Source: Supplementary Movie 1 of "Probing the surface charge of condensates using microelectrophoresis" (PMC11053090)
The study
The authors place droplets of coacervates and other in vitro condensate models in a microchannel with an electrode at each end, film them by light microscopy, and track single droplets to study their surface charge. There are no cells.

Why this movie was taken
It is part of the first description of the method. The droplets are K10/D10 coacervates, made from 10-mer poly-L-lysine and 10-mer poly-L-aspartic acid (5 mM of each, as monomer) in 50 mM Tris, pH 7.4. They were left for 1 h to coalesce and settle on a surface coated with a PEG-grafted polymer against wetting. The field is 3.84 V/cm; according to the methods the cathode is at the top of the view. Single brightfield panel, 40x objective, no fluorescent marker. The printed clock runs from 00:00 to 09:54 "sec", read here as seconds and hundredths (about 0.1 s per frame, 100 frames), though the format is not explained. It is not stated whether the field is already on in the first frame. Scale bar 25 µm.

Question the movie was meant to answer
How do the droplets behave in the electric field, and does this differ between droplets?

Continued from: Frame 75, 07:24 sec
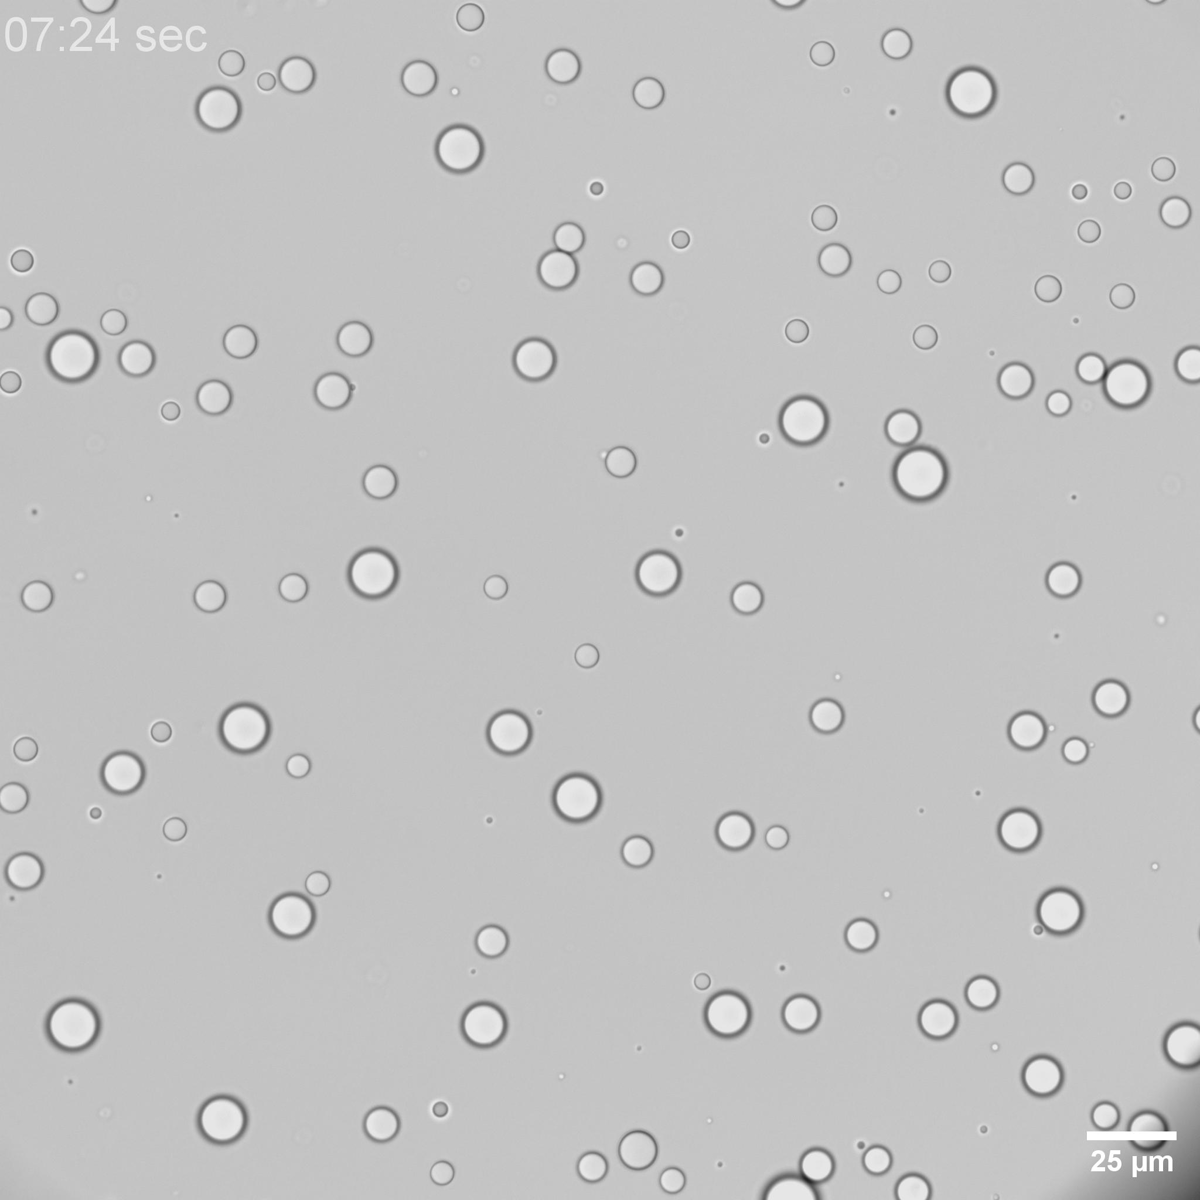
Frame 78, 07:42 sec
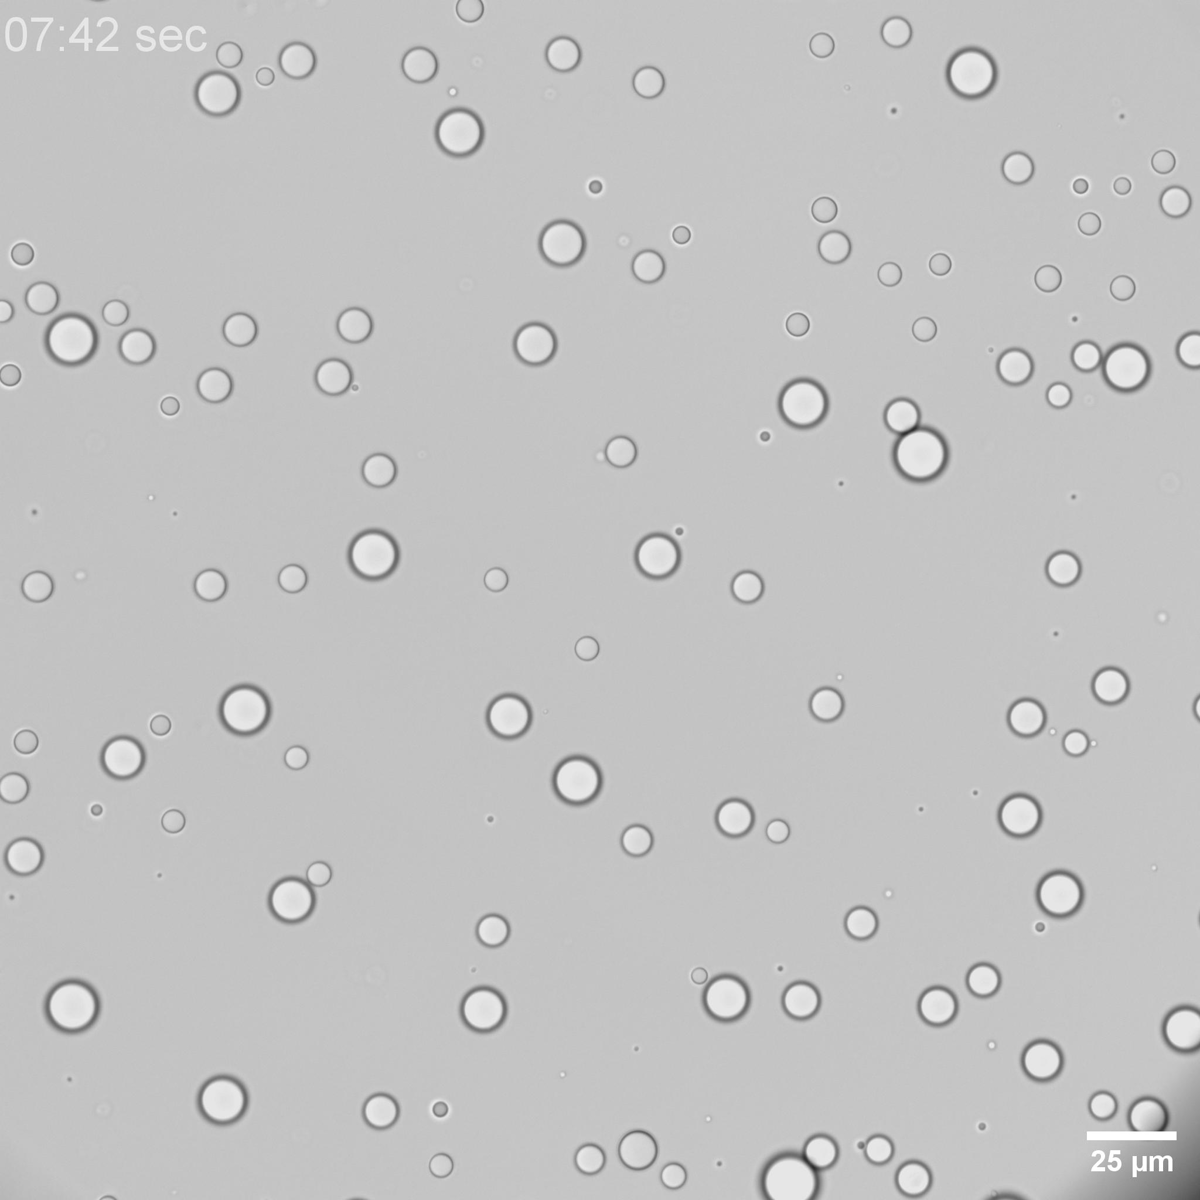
The nearly aligned pair finally coalesces, after about 0.3–0.4 s in contact. The droplets, roughly 9 and 11 µm across, are distinct at 07:24 but form one round, roughly 12.5 µm droplet by 07:30, conserving volume. It then moves at about 16 µm/s, in line with others its size. Their slight sideways offset did not prevent fusion; similar mobilities probably kept them sliding slowly enough for the buffer film to drain and rupture.

The small droplet on a large one's flank does the opposite: it slides about 1.4 µm farther out and now appears separated by a narrow gap, unfused after more than a second beside its neighbour. Elsewhere, the largest droplet has caught the smaller one ahead, and they touch without merging. Another large–small pair near the anode-side edge also stays distinct as the small droplet shifts outward.

Migration remains size-graded: the largest droplets make 17–19 µm/s and 7 µm droplets 7–9 µm/s, while both pinned droplets stay fixed.

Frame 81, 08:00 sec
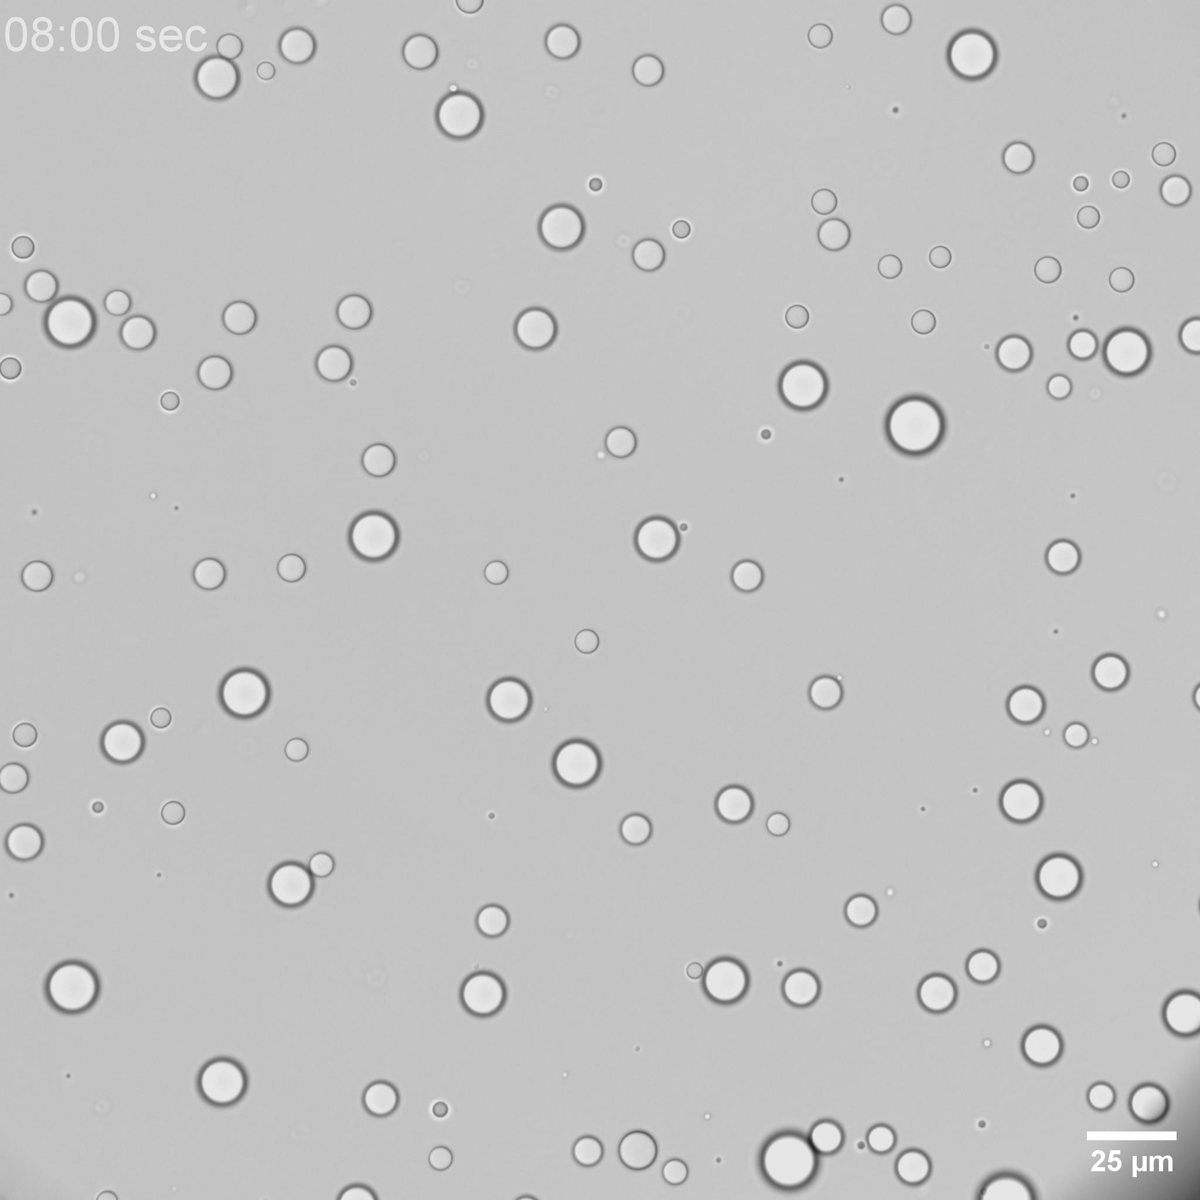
The largest droplet absorbs the smaller one pressed against its cathode-facing side, after about 0.2–0.3 s of contact. The partners, roughly 15 and 9.5 µm across, remain distinct at 07:48 but are one round droplet of about 16 µm by 07:54, conserving volume. The product keeps moving at about 18 µm/s, similar to other large droplets. Their offset was small enough for the fast droplet to keep pushing on the slow one, which probably drained the buffer film before the small droplet could slide away.

A similar pair near the anode-side edge shows the alternative: the small droplet slides about 1.4 µm farther out, still touching and unfused. Elsewhere, a previously separated flanking droplet opens its gap further, while near the cathode-side edge a large droplet has just reached a small one ahead.

Size-graded migration is otherwise unchanged: the largest droplets make 17–18 µm/s and 7 µm droplets about 7 µm/s, and both pinned droplets stay fixed.

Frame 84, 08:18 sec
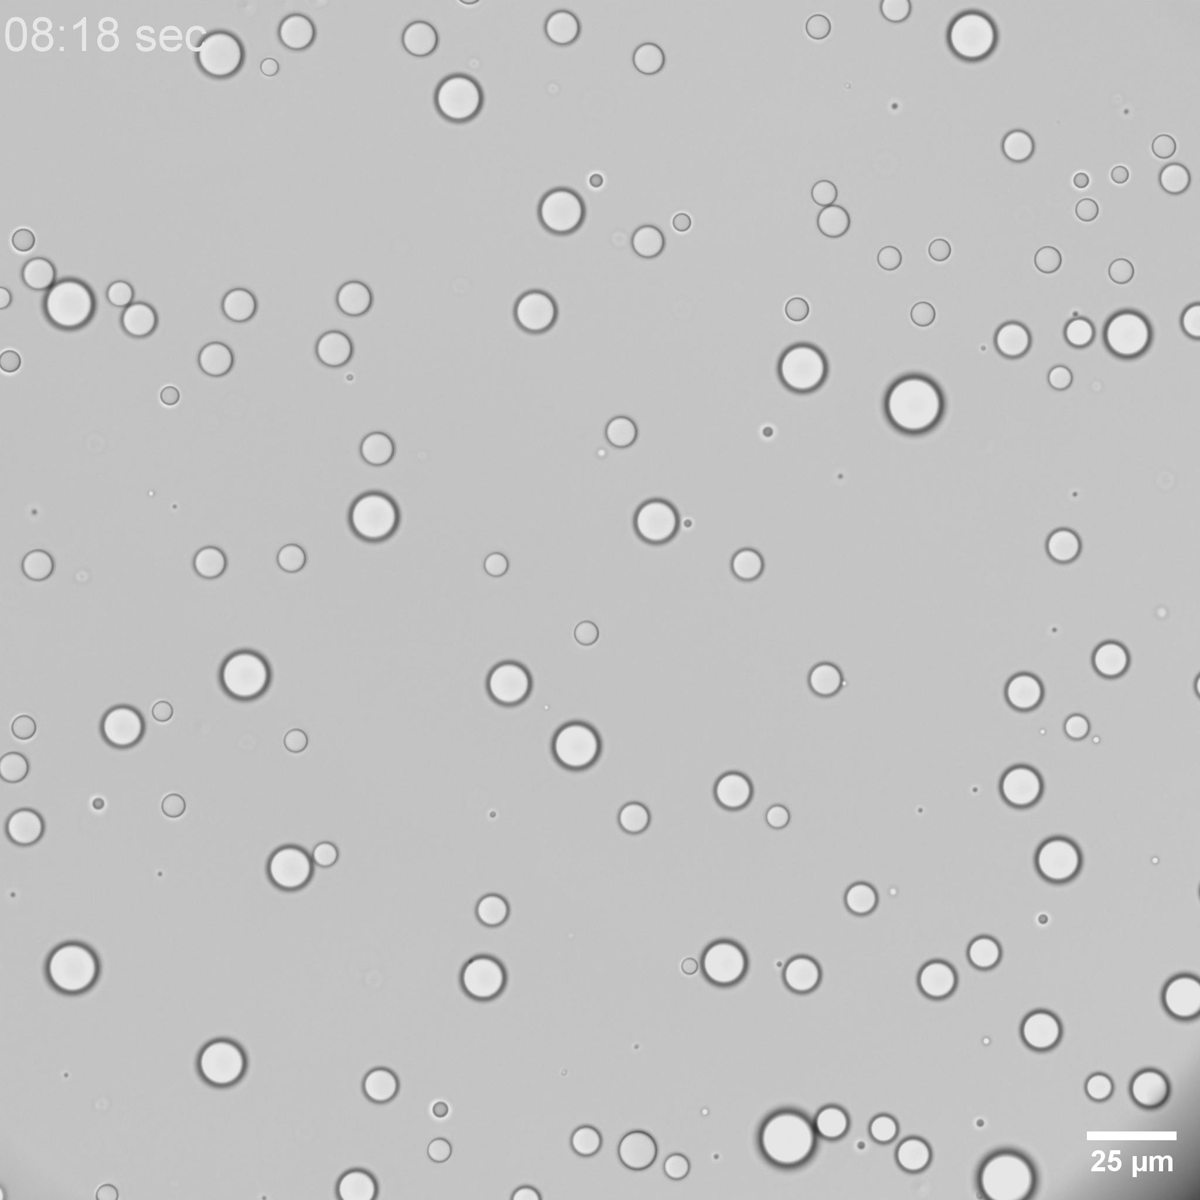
The large droplet near the cathode-side edge absorbs the small one it had just reached, after about 0.1–0.2 s of contact. The partners, roughly 12 and 7 µm across, are distinct at 08:06 but form one round, roughly 13 µm droplet by 08:12, about conserving volume. The small droplet lay almost directly ahead, again favouring film drainage over sliding. Another nearly aligned pair is now touching but unfused.

Glancing pairs keep escaping: beside two large droplets near the anode side, each small neighbour slides about 1.3 µm farther out, one opening a narrow gap.

One pale speck not only moves aside from a faster droplet's front but shifts about 1.5 µm backward, toward the anode, while specks elsewhere barely move. Return flow along the droplet's flanks, expected in electrophoresis, could explain this.

Migration is unchanged: the large droplets make 17–20 µm/s, those about 7 µm across about 8 µm/s, and both pinned droplets stay fixed.

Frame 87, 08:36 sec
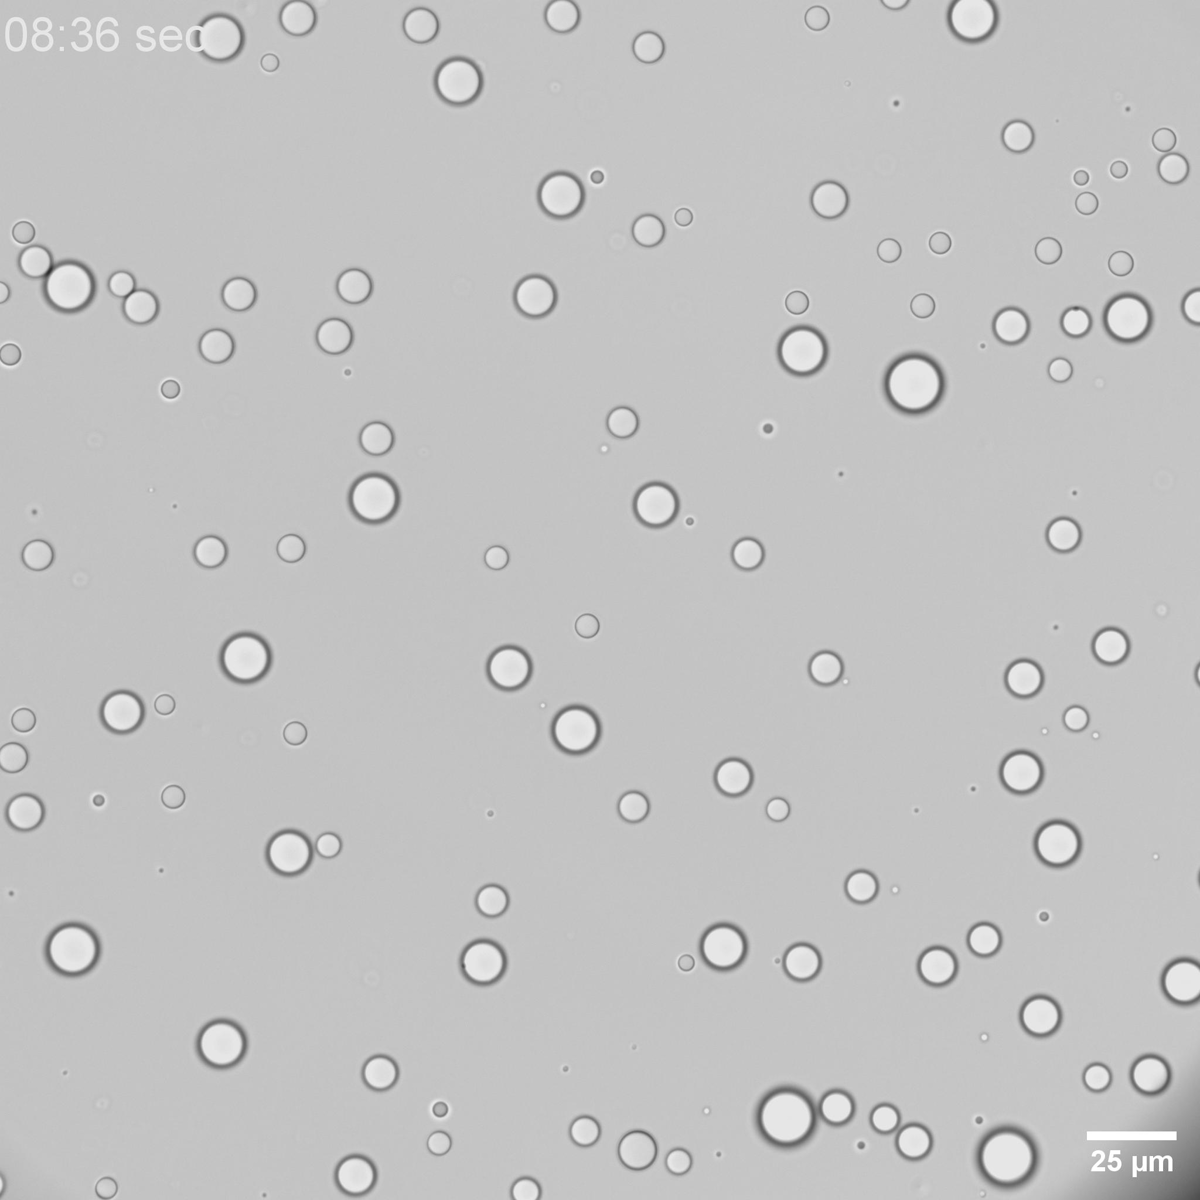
The nearly aligned pair noted last time coalesces after at least 0.2 s in contact. Its partners, roughly 7.5 and 9 µm across, remain distinct at 08:30 but form one round droplet of about 10 µm by 08:36, conserving volume. The larger partner trailed and kept pressing cathodeward on its slower neighbour, probably draining the buffer film until it ruptured.

Off-axis contact again gives the opposite result. Beside the large droplet near the anode-side edge, the small neighbour slides about 1.4 µm farther out and now separates by a narrow gap, while another previously separated flanking pair drifts farther apart. A third small droplet, still touching a large one's leading flank, advances about 3.7 µm when others its size make about 3 µm, so it is probably being pushed ahead as well as about 1 µm aside.

Size-graded migration is unchanged: the largest droplets make 17–19 µm/s and those about 7 µm across about 7 µm/s, while both pinned droplets stay fixed.

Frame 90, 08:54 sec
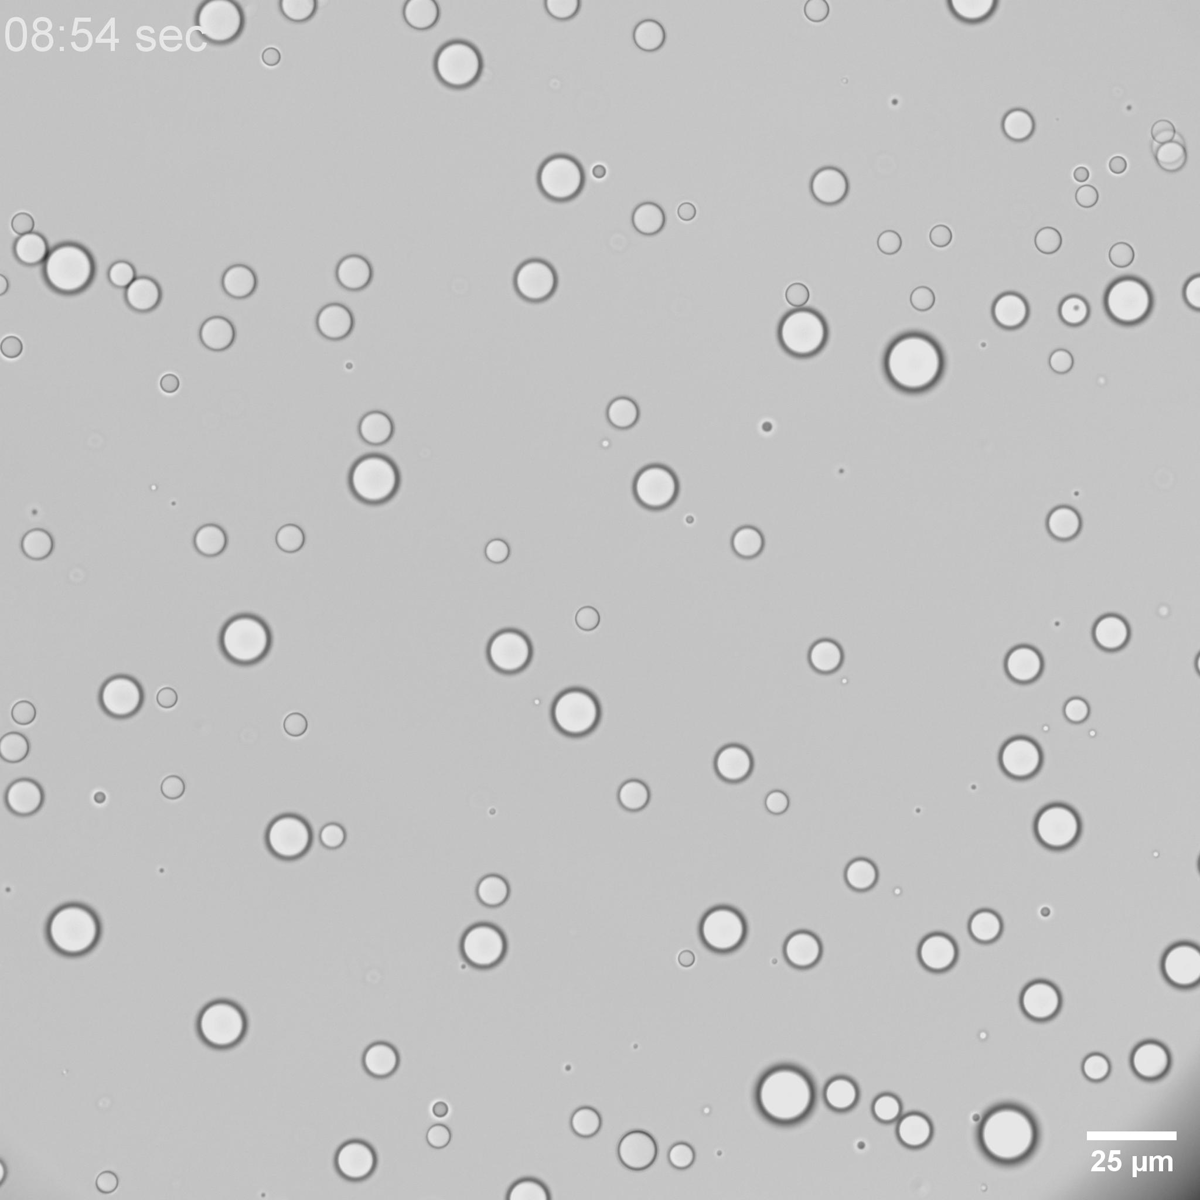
Two small droplets near the cathode-side edge coalesce, the larger having trailed and pressed on its slower neighbour ahead. Their partners, about 6.5 and 8.5 µm across, are still distinct at 08:48. By 08:54 both outlines appear overlaid with a faint rounder one, roughly 9–10 µm across, the size volume conservation predicts, while nearby droplets keep single outlines. As at 05:36, rupture and rounding probably fall within one exposure, so buffer-film drainage remains the likely slow step.

Off-axis contact persists unfused: beside a large droplet, the small neighbour slides about 1.3 µm farther out and has just met another small droplet ahead. Elsewhere a large droplet has nearly reached a small one almost directly ahead, a geometry that has favoured fusion.

The size grading extends to the top of the range: droplets near 13 µm make about 17 µm/s, while those of about 16 µm make 20–22, slightly above the earlier range for the largest. Droplets near 7 µm make 6–8 µm/s, and both pinned droplets stay fixed.

